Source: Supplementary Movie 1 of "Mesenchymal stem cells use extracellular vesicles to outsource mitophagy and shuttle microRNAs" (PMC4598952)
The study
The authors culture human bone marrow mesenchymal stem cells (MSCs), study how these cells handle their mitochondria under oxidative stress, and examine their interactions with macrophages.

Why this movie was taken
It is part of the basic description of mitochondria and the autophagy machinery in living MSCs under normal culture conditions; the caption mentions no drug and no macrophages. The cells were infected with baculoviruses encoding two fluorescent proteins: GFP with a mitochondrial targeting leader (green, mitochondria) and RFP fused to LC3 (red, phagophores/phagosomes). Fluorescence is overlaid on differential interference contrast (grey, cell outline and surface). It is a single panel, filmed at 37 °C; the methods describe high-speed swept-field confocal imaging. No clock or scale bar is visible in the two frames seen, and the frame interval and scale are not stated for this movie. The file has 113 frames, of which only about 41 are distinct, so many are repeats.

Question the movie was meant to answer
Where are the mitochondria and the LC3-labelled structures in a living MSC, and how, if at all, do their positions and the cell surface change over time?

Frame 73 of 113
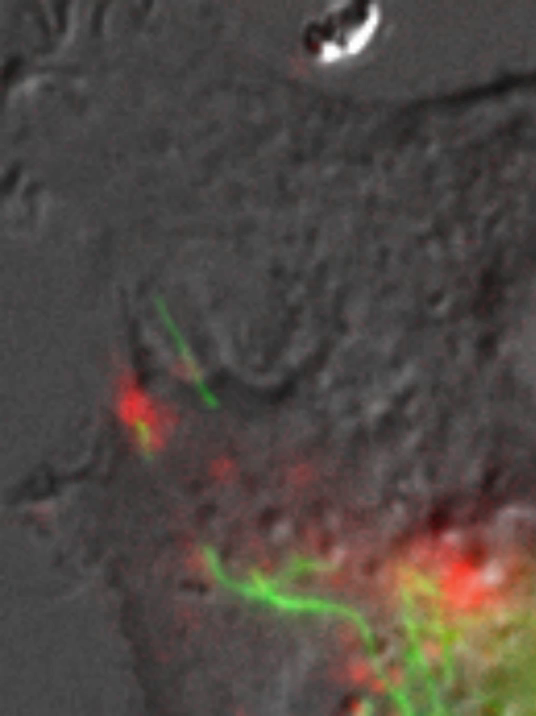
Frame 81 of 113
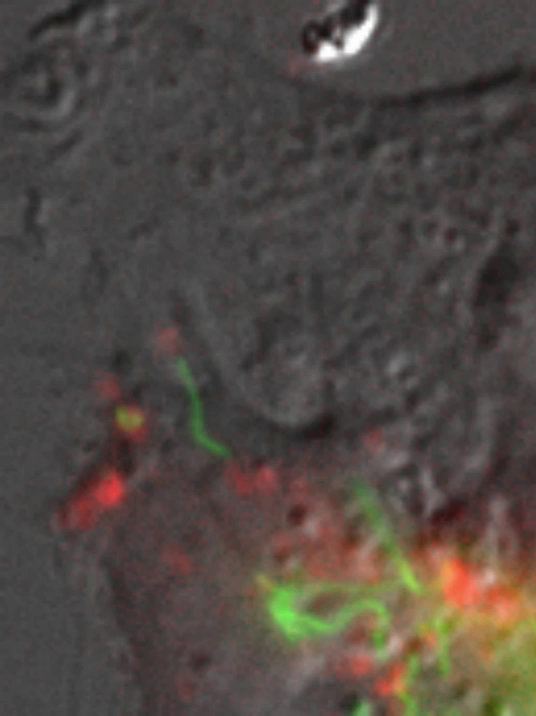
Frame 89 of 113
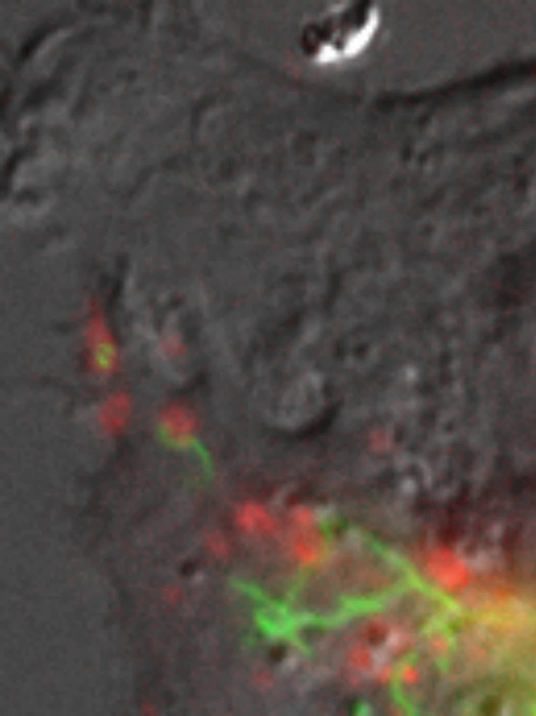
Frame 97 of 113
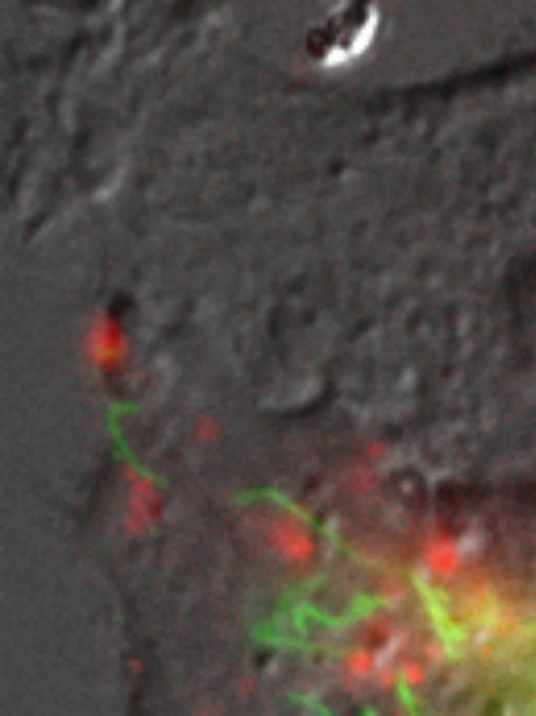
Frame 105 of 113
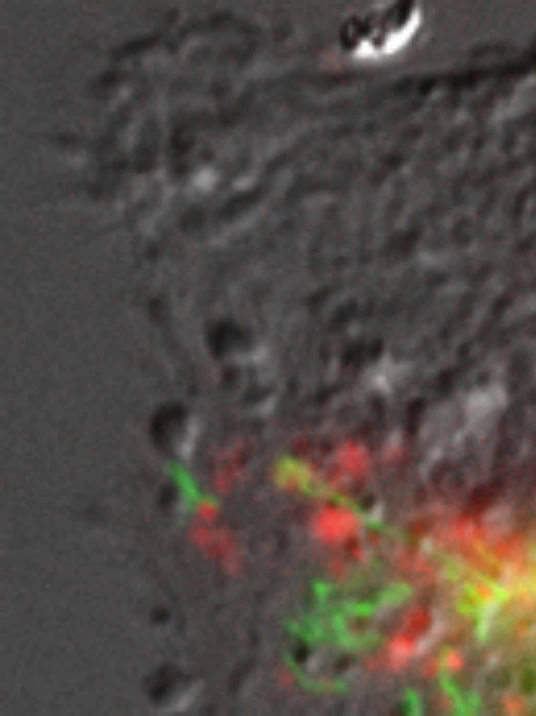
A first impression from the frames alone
A peripheral mitochondrion rounds into a ring within an LC3 structure, loses GFP as LC3 compacts beside a surface bump, then vanishes from the edge. Frames show a short rod overlapping an LC3 cluster (73), a ring-like body bordered by LC3 (81), the ring within a tapered LC3 structure (89), and one compact LC3 body with weak GFP against a steep DIC bump (97). At 105 neither marker is visible there, although bumps line the retracted edge. Established knowledge: GFP dims in acid more readily than many RFPs, so engulfment followed by acidification would fit. Inference: capture may take place at the plasma membrane rather than near the nucleus, with the body then shed, digested or carried inward. Defocus, stacking in depth and mistaken identity between recorded images remain possible.

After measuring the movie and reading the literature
Mitochondrial fragment dims inside autophagy-marked body at cell edge
At the edge of one human stem cell, a small mitochondrial fragment overlaps a body carrying an autophagy marker, loses about half its green signal between two recorded images while the marker signal nearly doubles, and is no longer found there after the cell edge pulls back.

What cannot be tested comes first. This is one body in one cell, and the GFP loss is a single step. Without depth, pH or membrane markers, the movie cannot show enclosure, acidification or shedding.

Mesenchymal stem cells are proposed to pack mitochondria into LC3-marked bodies and export them. The first reader saw a mitochondrion at the edge round into a ring within LC3, lose GFP and vanish. The file holds 15 independent images, so the event rests on five.

The association is real in projection. In 4 of 4 images (73-97) the fragment lies 0.87-1.00 on LC3, against 0.10-0.13 for random placement. Across the movie, 7 of 9 compact marginal fragments sit mostly on LC3, against 0 of 10 long filaments. These are probably repeated views of one or two bodies, and the size cut was mine. Bleed-through is excluded.

Two details do not hold as written. No ring is resolved: 0 of 4 images show a hole. Simulated rings show that one this small could be missed, so it is unresolved rather than excluded. The LC3 body does not compact: its area grows by a third and its signal nearly doubles, perhaps by joining or overlapping a neighbour.

From 89 to 97 the fragment's GFP falls 47%, or 30-43% in fixed apertures. Whole-image GFP is flat, a neighbouring filament is no dimmer, and sharpness is unchanged. These controls favour something local: acid, tilt, exchange of objects or loss of material. They count against my focus reading. The assumed same body also dimmed at 65 and recovered at 73, a step that does look like focus. It shows that dimming alone is not acidification, without refuting it at 97.

The margin then retracts and the debris landmark shifts 36 px. Neither marker is left in the old zone, and no free labelled body appears outside. Fate is unresolved.

In 2 other movies opened the sequence is not seen.

The source paper already owns the central sighting: arrows in Fig. 2b-d mark this body at 41, 57 and 89. Those panels stop before the dimming and disappearance, and the movie shows no release. Electron microscopy of collected vesicles (Fig. 1a) supports export separately. The LC3 blots of Supplementary Fig. 1D disagree with each other. Capture at the membrane is not shown either, since the association exists by 41. Acidic mitochondrial rings, mitochondrial export and delayed acidification are known. Fast z-stacks with an acid-stable mitochondrial marker would settle it.

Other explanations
CAUSE OF THE GFP DROP (one step)
1. Focus or local tilt, about 35%. For: at 65 the assumed same body was dim (12.2k, peak 30) and at 73 bright again (25.5k, peak 91), when another filament was also dim per length (332, then 404) and image sharpness lower (0.567, then 0.684). Against: at 97 the filament is not dimmer or wider, sharpness is unchanged (0.648, 0.652) and the blob is not larger (30x22 vs 33x23 px).
2. Acid quenching, about 25%. For: body-specific GFP fall with LC3 still bright. Against: one image pair; no pH control; residual GFP; the 65-73 recovery shows dimming without acid if identity holds. That recovery may be focus, so it does not refute acid at 97. Engulfed mitochondria in neurons stay non-acid for hours to days, a different cell type.
3. Stacking in depth or identity exchange, about 25%. For: projection only, crowded LC3. Against: repeated overlap, short last link.
4. Fragmentation or digestion without acid reading, about 15%. For: second faint speck at 97 (1.1k). Against: only about a tenth of the loss.

FATE AFTER 97
5. Carried with retraction or inward, or out of focus, about 70%. For: retraction; yellow bodies inside at 105 and 113. Against: about 15 um from the last position and, at 105, on a filament end.
6. Shed, about 15%. For: authors' model; LC3 at the dark DIC edge at 97. Against: no free labelled body outside at 105 or 113; bumps at 105 are unlabelled.
7. Digested on the spot, about 15%. Against: LC3 as well as GFP is gone.

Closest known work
Nearest: PMC4598952 (source, opened): same body, same images, loading and export claimed. What is left as new is one unexplained GFP drop with LC3 gain at 97 and the missing body at 105-113.
PMC4247758 (opened): ring or cup-shaped acidic mitochondrial spheroids after CCCP; here no ring is resolved and no drug used.
PMC6959996 (opened in passages): rounded mitochondria in LC3-positive bodies, strong somal bias, acidification delayed hours to days; differs in cell type and place. It also states that basal autophagy of mitochondrial fragments starts in the distal axon, so peripheral capture as such is known.
PMC11157114 (review, opened in passages): LC3-positive exophers, mitocytosis and other release routes; no event like this in MSCs in the passages read.
PMC9240011 (abstract only): mitochondrial secretion without ATG8 conjugation; differs, as LC3 is present here.

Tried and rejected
Bleed-through (rejected). Global bleaching (rejected). Chance overlap in the margin (unlikely; depth untested). Ring (no hole; small rings below resolution). LC3 compaction (rejected). Global defocus at 97 (not supported by filament and sharpness controls; local tilt remains). My first use of the 65-73 recovery as strong evidence against acid was weakened, because that step also looks like focus. Automatic edge distance threshold-dependent and unused. Automatic speck list in Movie 3 mixed cell-body LC3 with edge specks; crops used instead. Continuity to yellow bodies at 105 and 113 unproven.

